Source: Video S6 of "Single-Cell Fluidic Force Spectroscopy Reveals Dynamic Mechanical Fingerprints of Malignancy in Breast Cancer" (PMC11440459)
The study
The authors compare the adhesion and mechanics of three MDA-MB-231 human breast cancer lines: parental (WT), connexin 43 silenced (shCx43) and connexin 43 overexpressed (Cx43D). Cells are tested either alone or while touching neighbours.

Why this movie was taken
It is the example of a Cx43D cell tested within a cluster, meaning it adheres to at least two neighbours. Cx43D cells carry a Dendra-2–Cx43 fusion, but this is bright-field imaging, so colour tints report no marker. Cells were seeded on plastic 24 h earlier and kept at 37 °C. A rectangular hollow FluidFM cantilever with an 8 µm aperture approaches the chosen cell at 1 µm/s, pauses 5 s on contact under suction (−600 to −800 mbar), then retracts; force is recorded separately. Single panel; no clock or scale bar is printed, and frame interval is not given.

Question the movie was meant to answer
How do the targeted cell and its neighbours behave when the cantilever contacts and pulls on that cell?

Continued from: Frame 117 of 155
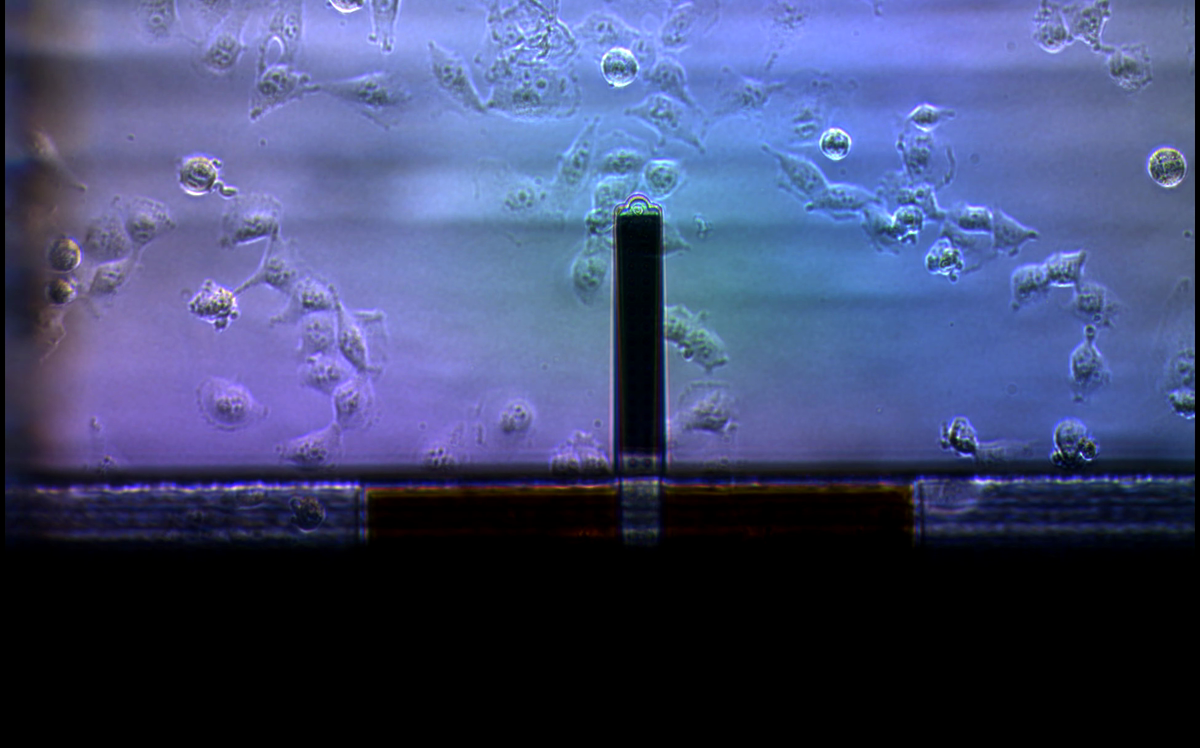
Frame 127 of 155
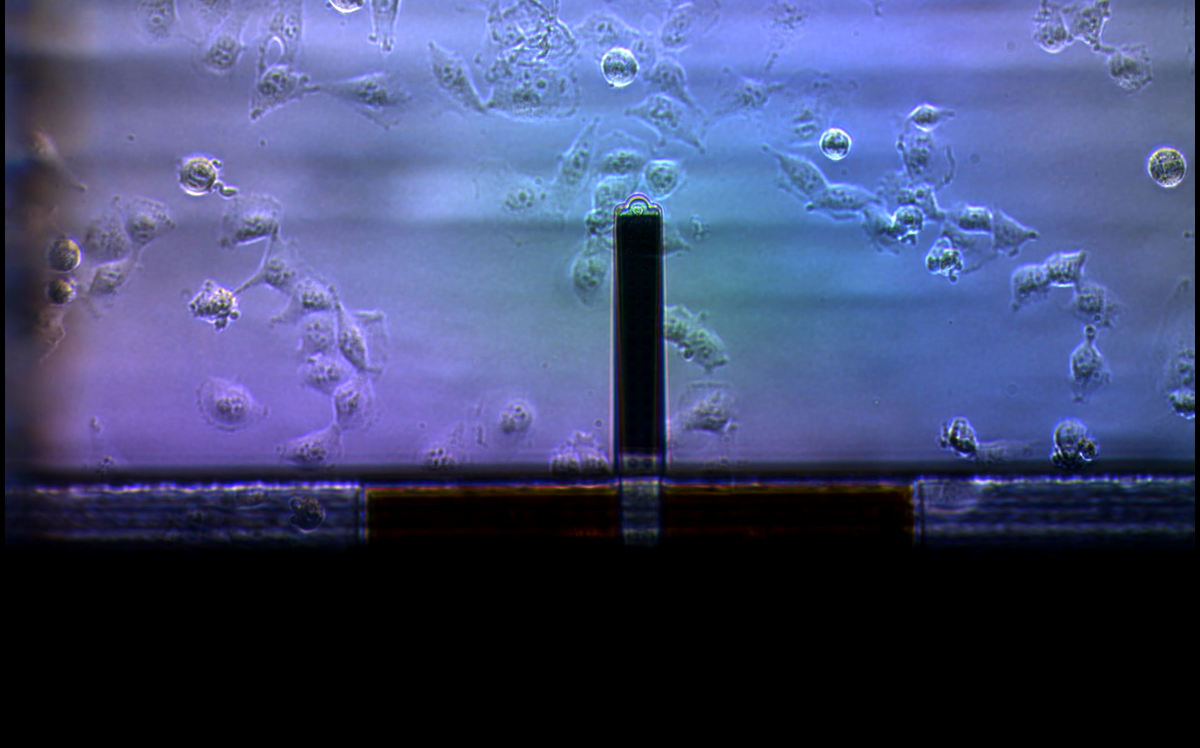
The cluster is still again, so the lift's visible consequences are over or are confined to what the probe hides. The target's marginal knob remains out of sight under the cantilever, the strand that slackened during the lift stays loose, and another still curves toward the tip. This arrangement suggests that the target's edge has been raised, but the view from above cannot show whether its base still holds.

The cells beyond the tip keep their borders and the lower neighbour keeps its shape. None springs back, so any elastic recoil in these cells was finished or too small to see. The aperture remains a ring and the backward slide has largely stopped, which neither confirms nor rules out continued lifting.

The small refractile body beside the cluster drifts only slightly nearer the tapered cell. Because it approached from open medium over many frames, it is probably loose debris rather than part of the target's margin. Cells far from the probe do not change, so the mechanical effect has stayed local.

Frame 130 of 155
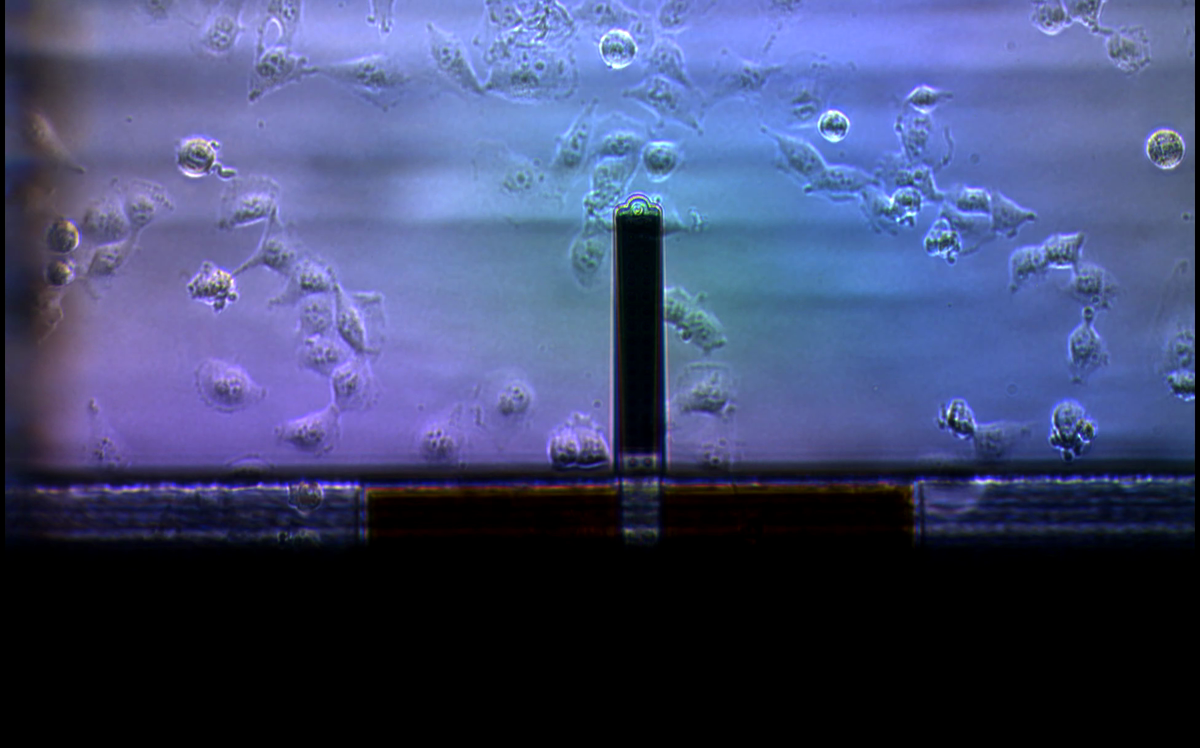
The neighbours stay anchored as the plastic begins to move again: cells across the field advance together past the fixed tip by a fraction of a cell length, too fast and too uniformly for crawling or a pull. The operator has probably finished lifting and is moving away to see what came off.

The shift offers a first test of whether the target is still attached to the plastic or to its neighbours. The strip just uncovered beyond the tip shows bare plastic and a small refractile fragment, not an obvious cell body. The target may have come away, leaving a membrane remnant, but it could still lie under the probe. The lower neighbour keeps its shape and links, and none of the visible neighbours is dragged back toward the tip, so no strong tether to a held cell is evident.

The small refractile body lags the plastic and closes on the lamella, suggesting that it is loose or tethered above the substrate.

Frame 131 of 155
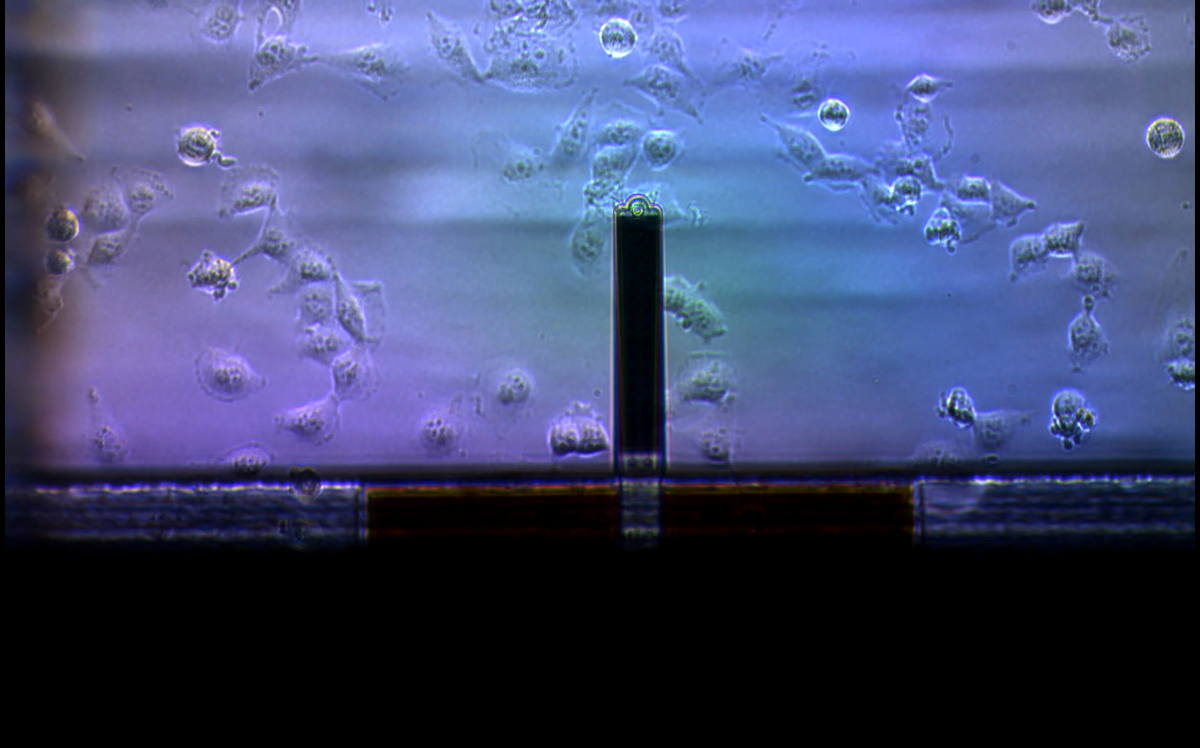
The target's place in the cluster is now exposed, and its granular body is gone. The plastic takes another small step past the fixed tip, uncovering most of the site between the round cell and the tapered cell, where only a pale, thin sheet and fine strands are visible. Before contact a granular cell filled that space, so it has probably come off the plastic and may be held under the tip. The pale sheet could be the tapered cell's lamella, formerly overlapped by the target, or membrane the target left behind.

Fine, upright strands now cluster at both sides of the tip, some running toward the granular junction. They are probably retraction fibres or membrane tethers linking the lifted cell to its surroundings.

The neighbours stay anchored. The lower cell, the cell above it and the round cell advance with the rest of the field, outlines and spacing kept, so this is transport rather than migration or recoil. If tethers still run to the target, they are too slack or weak to deform these cells.

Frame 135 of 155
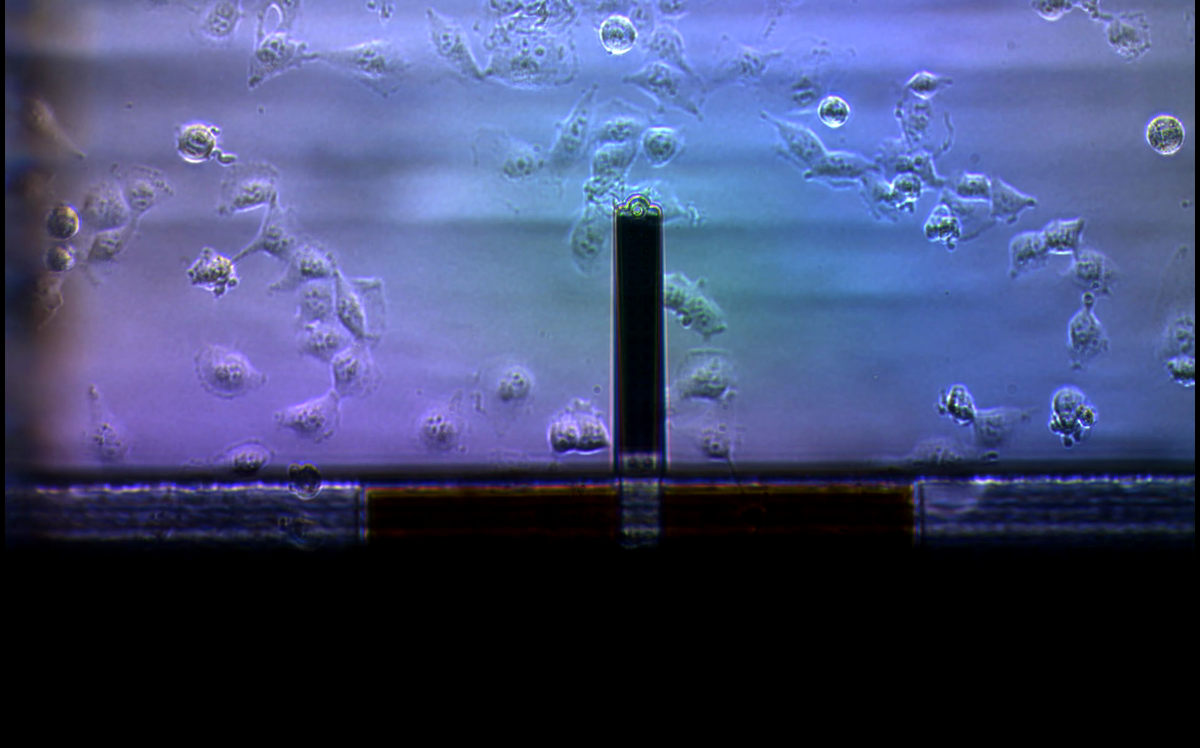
The cluster has lost its target but is otherwise at rest as the plastic's travel dwindles and stops. The gap where the granular cell sat stays empty apart from a thin pale sheet, and no neighbour spreads or contracts into it, as expected when actin-driven spreading needs longer.

Fine strands still run between the granular junction and one shoulder of the tip, with a beaded line beside them, and spiky strands flank the other shoulder. These are probably membrane tethers or retraction fibres between the lifted target and its former neighbours, so separation may be incomplete even though the cell body has gone. Beading is common in thin membrane tubes under changing tension, though bright field cannot identify these strands.

The lower neighbour keeps its rounded body and its links to the cells above, with neither stretching toward the tip nor visible recoil. Any tether is therefore carrying too little force to deform it, while its integrin anchors keep it in place.

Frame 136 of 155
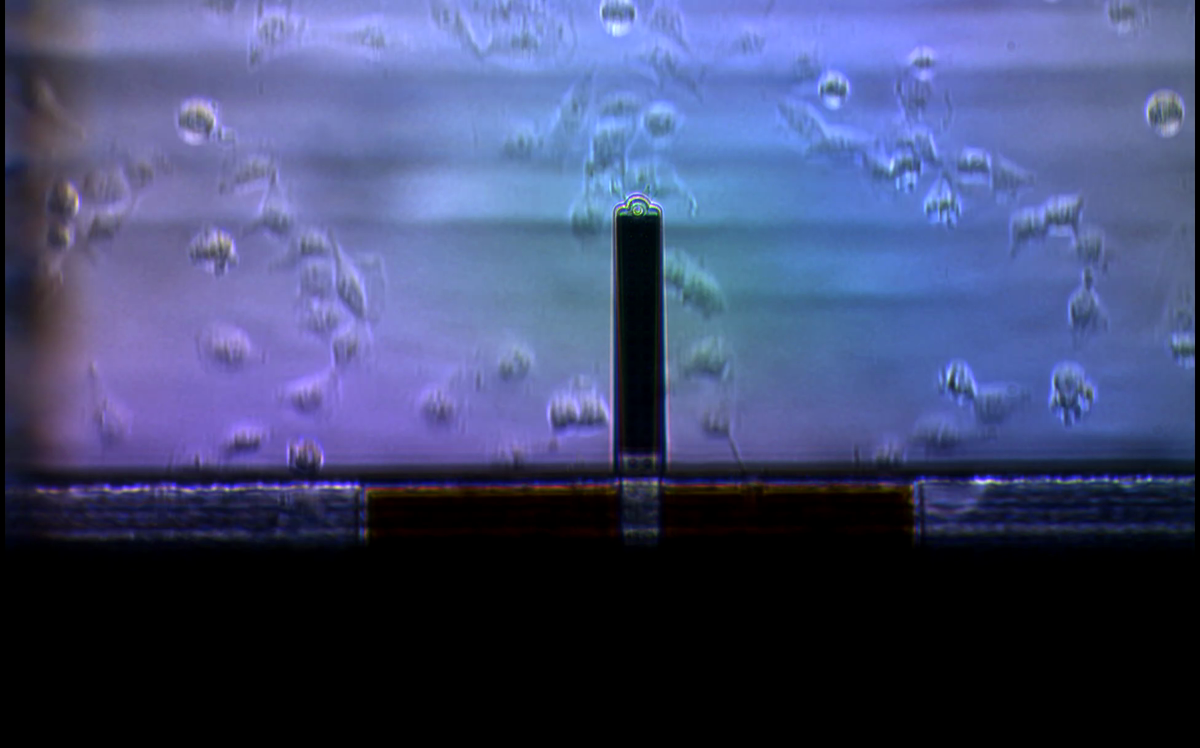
The cells' substrate anchors hold through a renewed, faster move of the plastic, which now pulls the cluster away from the probe. Spread cells, round cells and the paired cells near the cantilever base all advance together past the fixed tip by a fraction of a cell body, and their upright smearing is motion blur, not stretched cytoplasm. The lower neighbour goes with them and is not left behind at the tip, so no short, strong tether holds it to the probe.

Spiky strands remain close to the tip while the cells slide past. That favours strands held by the probe, probably parts of the lifted target, over fibres rooted on the plastic, but blur prevents any single strand from being followed.

The refractile fragment moves only about half as far as the cells. Together with its earlier drift through the medium, this shows that it is not firmly fixed to the plastic or to the tapered cell. It is probably suspended debris carried by the moving fluid, so its apparent trailing is not evidence of a stretched cell tether.

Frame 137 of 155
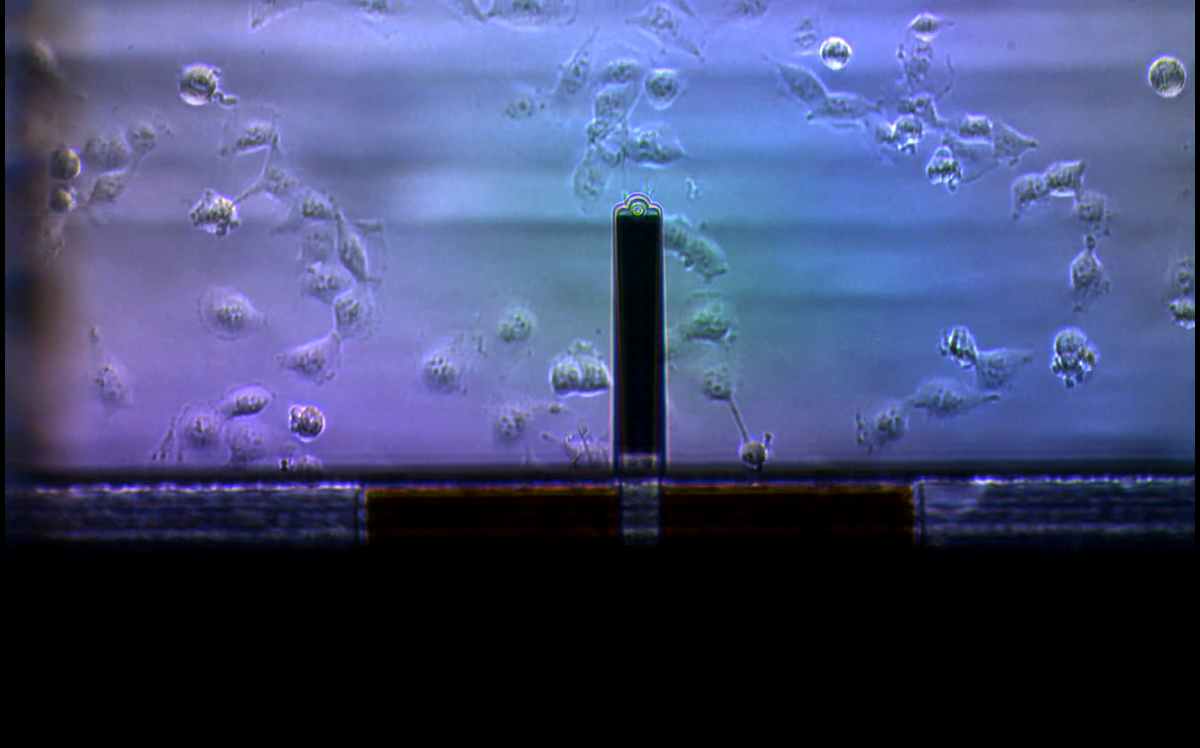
The cluster's remaining cells leave with the plastic, and the target does not go with them. The lower, round and tapered cells keep the spacing they had before contact, but the granular cell that sat between them is missing. The tapered cell beside the gap was already its neighbour at the start, so it is not the target left behind. The round and lower cells keep their shapes, and the tapered cell stays attached but borders the gap with a thin, irregular sheet.

Fine, spiky strands stay at the shoulders of the tip and now end freely. Those on one side had run toward the granular junction, so the links have parted or pulled out somewhere along their length. They are probably retraction fibres or membrane tethers of a held cell, which supports detachment, although the cantilever still hides any body beneath it. The neighbours' anchors outlasted these links, and no neighbour was dragged toward the tip.

The refractile fragment lags the plastic and now sits apart from the tapered cell, as free debris would.

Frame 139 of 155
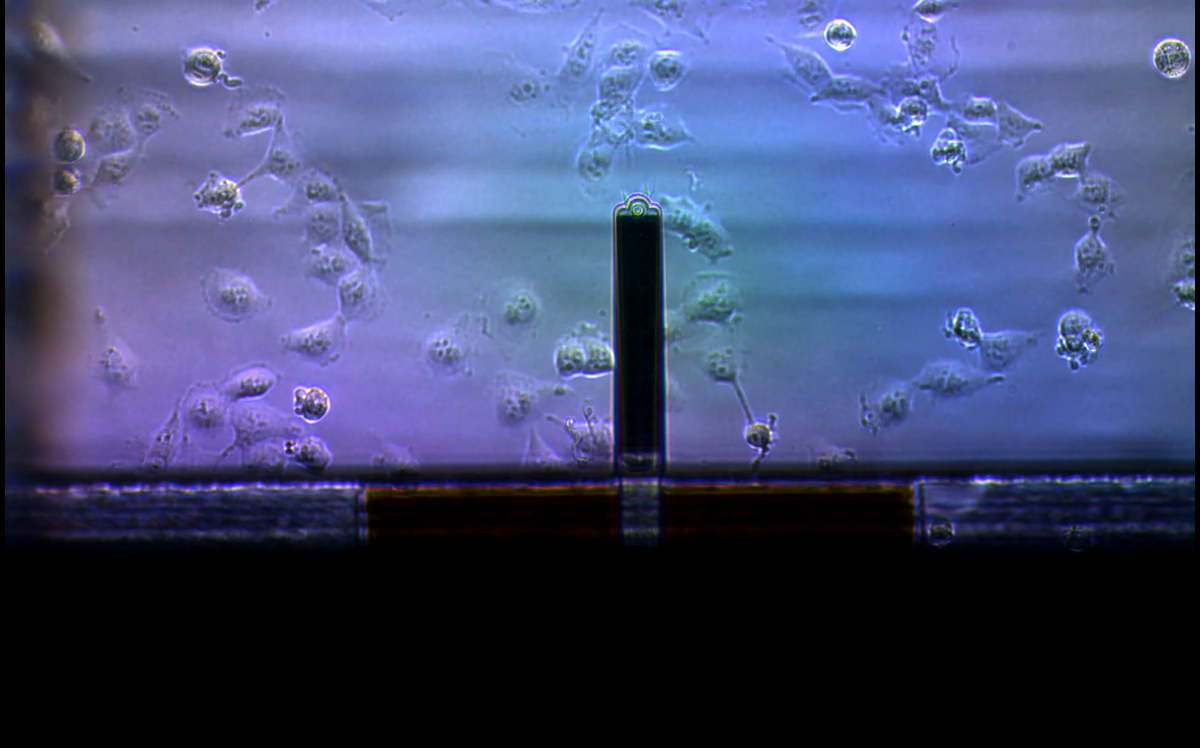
The target probably remains on the probe, at least in part, while its former neighbours leave with the plastic. The fine, spiky strands around the aperture keep their place as the cells across the field advance past it. Strands rooted on the plastic should have travelled too, so these more likely belong to a held cell or torn membrane, perhaps as retraction fibres or stretched cortex. This strengthens the case for detachment, although a whole cell body is still not visible.

The rounded lower neighbour stays with its group as the gap to the tip widens, without elongating or trailing a visible tether. Its substrate anchors and remaining contacts therefore hold, and any link to the target has broken, gone slack or become too thin to resolve.

The refractile fragment again moves about half as far as the plastic, so the tapered neighbour draws away from it while a lobed pair of cells beside the cantilever closes in. Its changing company fits a loose body carried in the medium rather than one fixed to either cell.

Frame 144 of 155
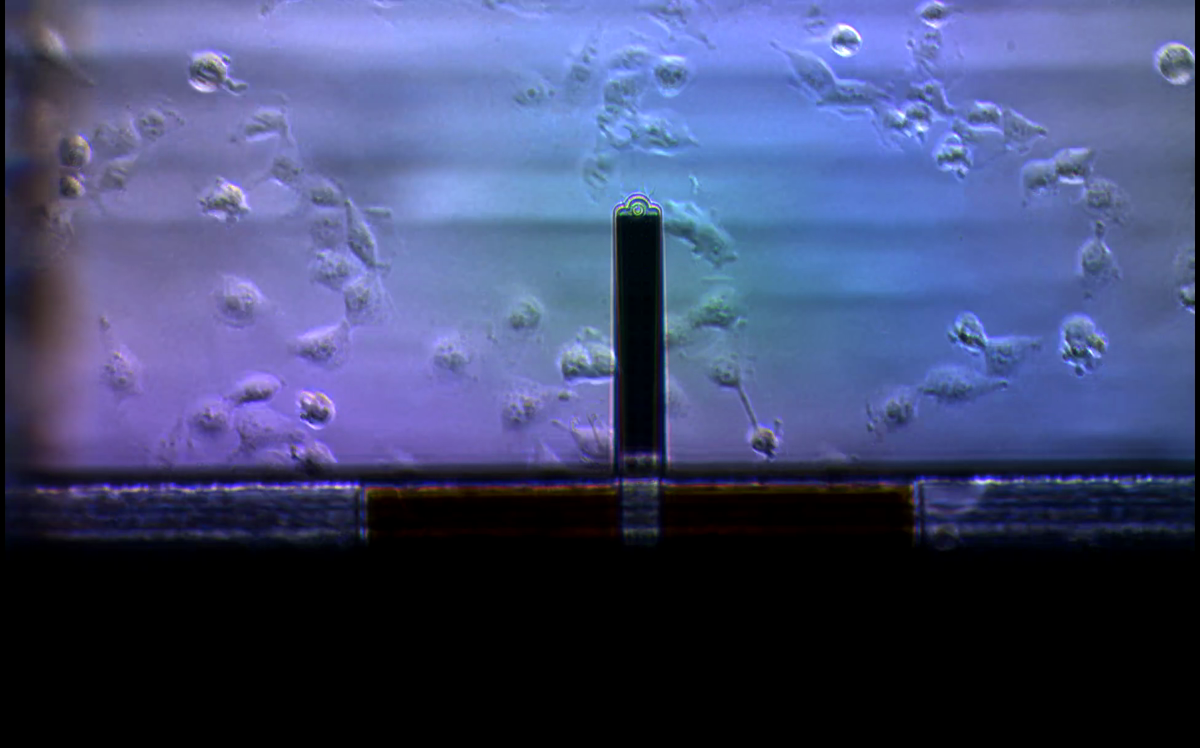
The cluster's remaining cells rest on their anchors for most of this interval, and then the plastic starts to move again, this time reversing: it carries the cells back toward the probe and slightly sideways. During the pause the rounded neighbour and the tapered cell keep their outlines, with no slow retraction or rounding. Any elastic recoil from a broken contact was therefore over, or too small to see. Slower actomyosin remodelling or new protrusion over the vacated site would probably need more time than this.

When the plastic moves, the rounded neighbour, the knobbly cell and the isolated spread cells shift together. The faded lamellae and thin processes in the last step are motion blur, not retraction. The fine strands stay at the aperture through the pause and do not travel with the cells when the plastic reverses. Having stayed behind during movement in both directions, they are most likely held by the probe, probably as part of the target. A whole detached cell body is still not visible.

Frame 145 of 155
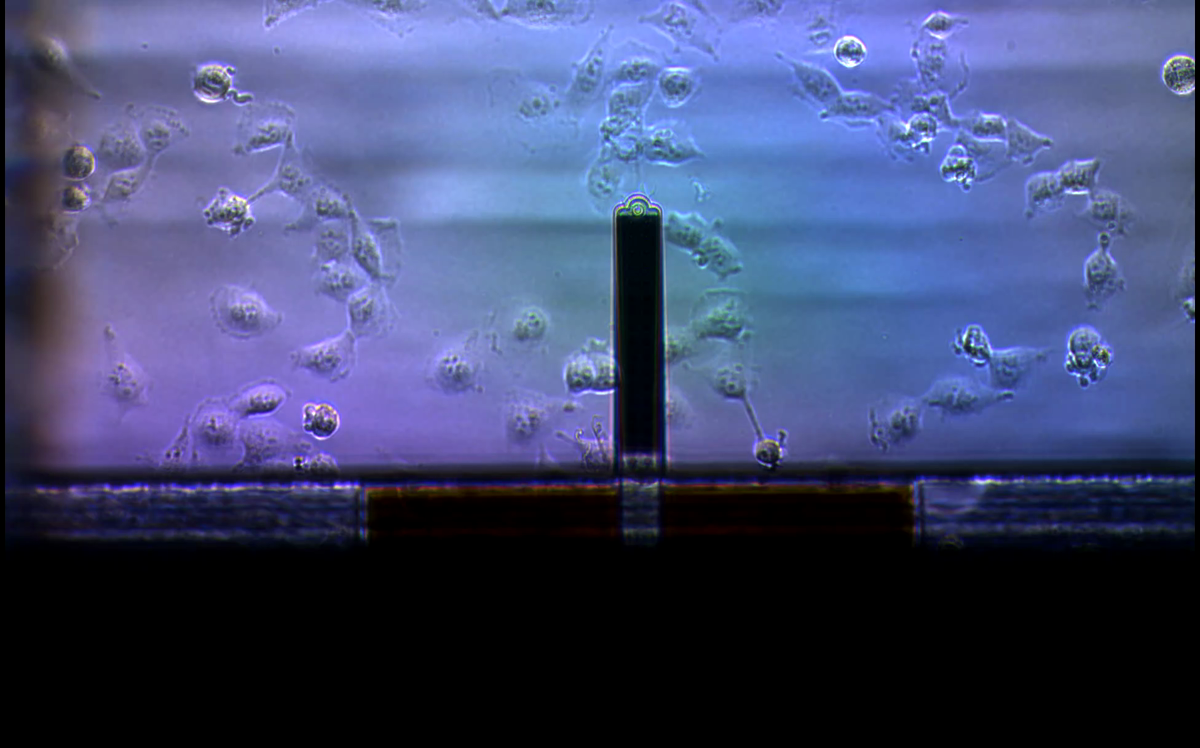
The cells keep their grip on the plastic as its return toward the probe continues for one more short step, and their spread shape is intact. Thin lamellae, perinuclear granules and the process bridging to the knobbly cell all reappear within a single frame step, far faster than actin could rebuild them. This confirms that they were blurred by the moving plastic, not retracted.

The clearer view keeps the gap in the cluster in sight: the round, tapered and lower neighbours hold their original spacing around the missing cell. The spiky strands are still at the tip and again have not moved with the cells. They are therefore probably attached to the probe or to material it holds. A spread cell well away from the probe also has fine, broken strands beside it, probably retraction fibres or thin protrusions from ordinary migration. Such fibres thus form without any pull, and the strands at the tip may partly have existed before the target was lifted. No held cell body is visible, and the neighbours show no tearing.

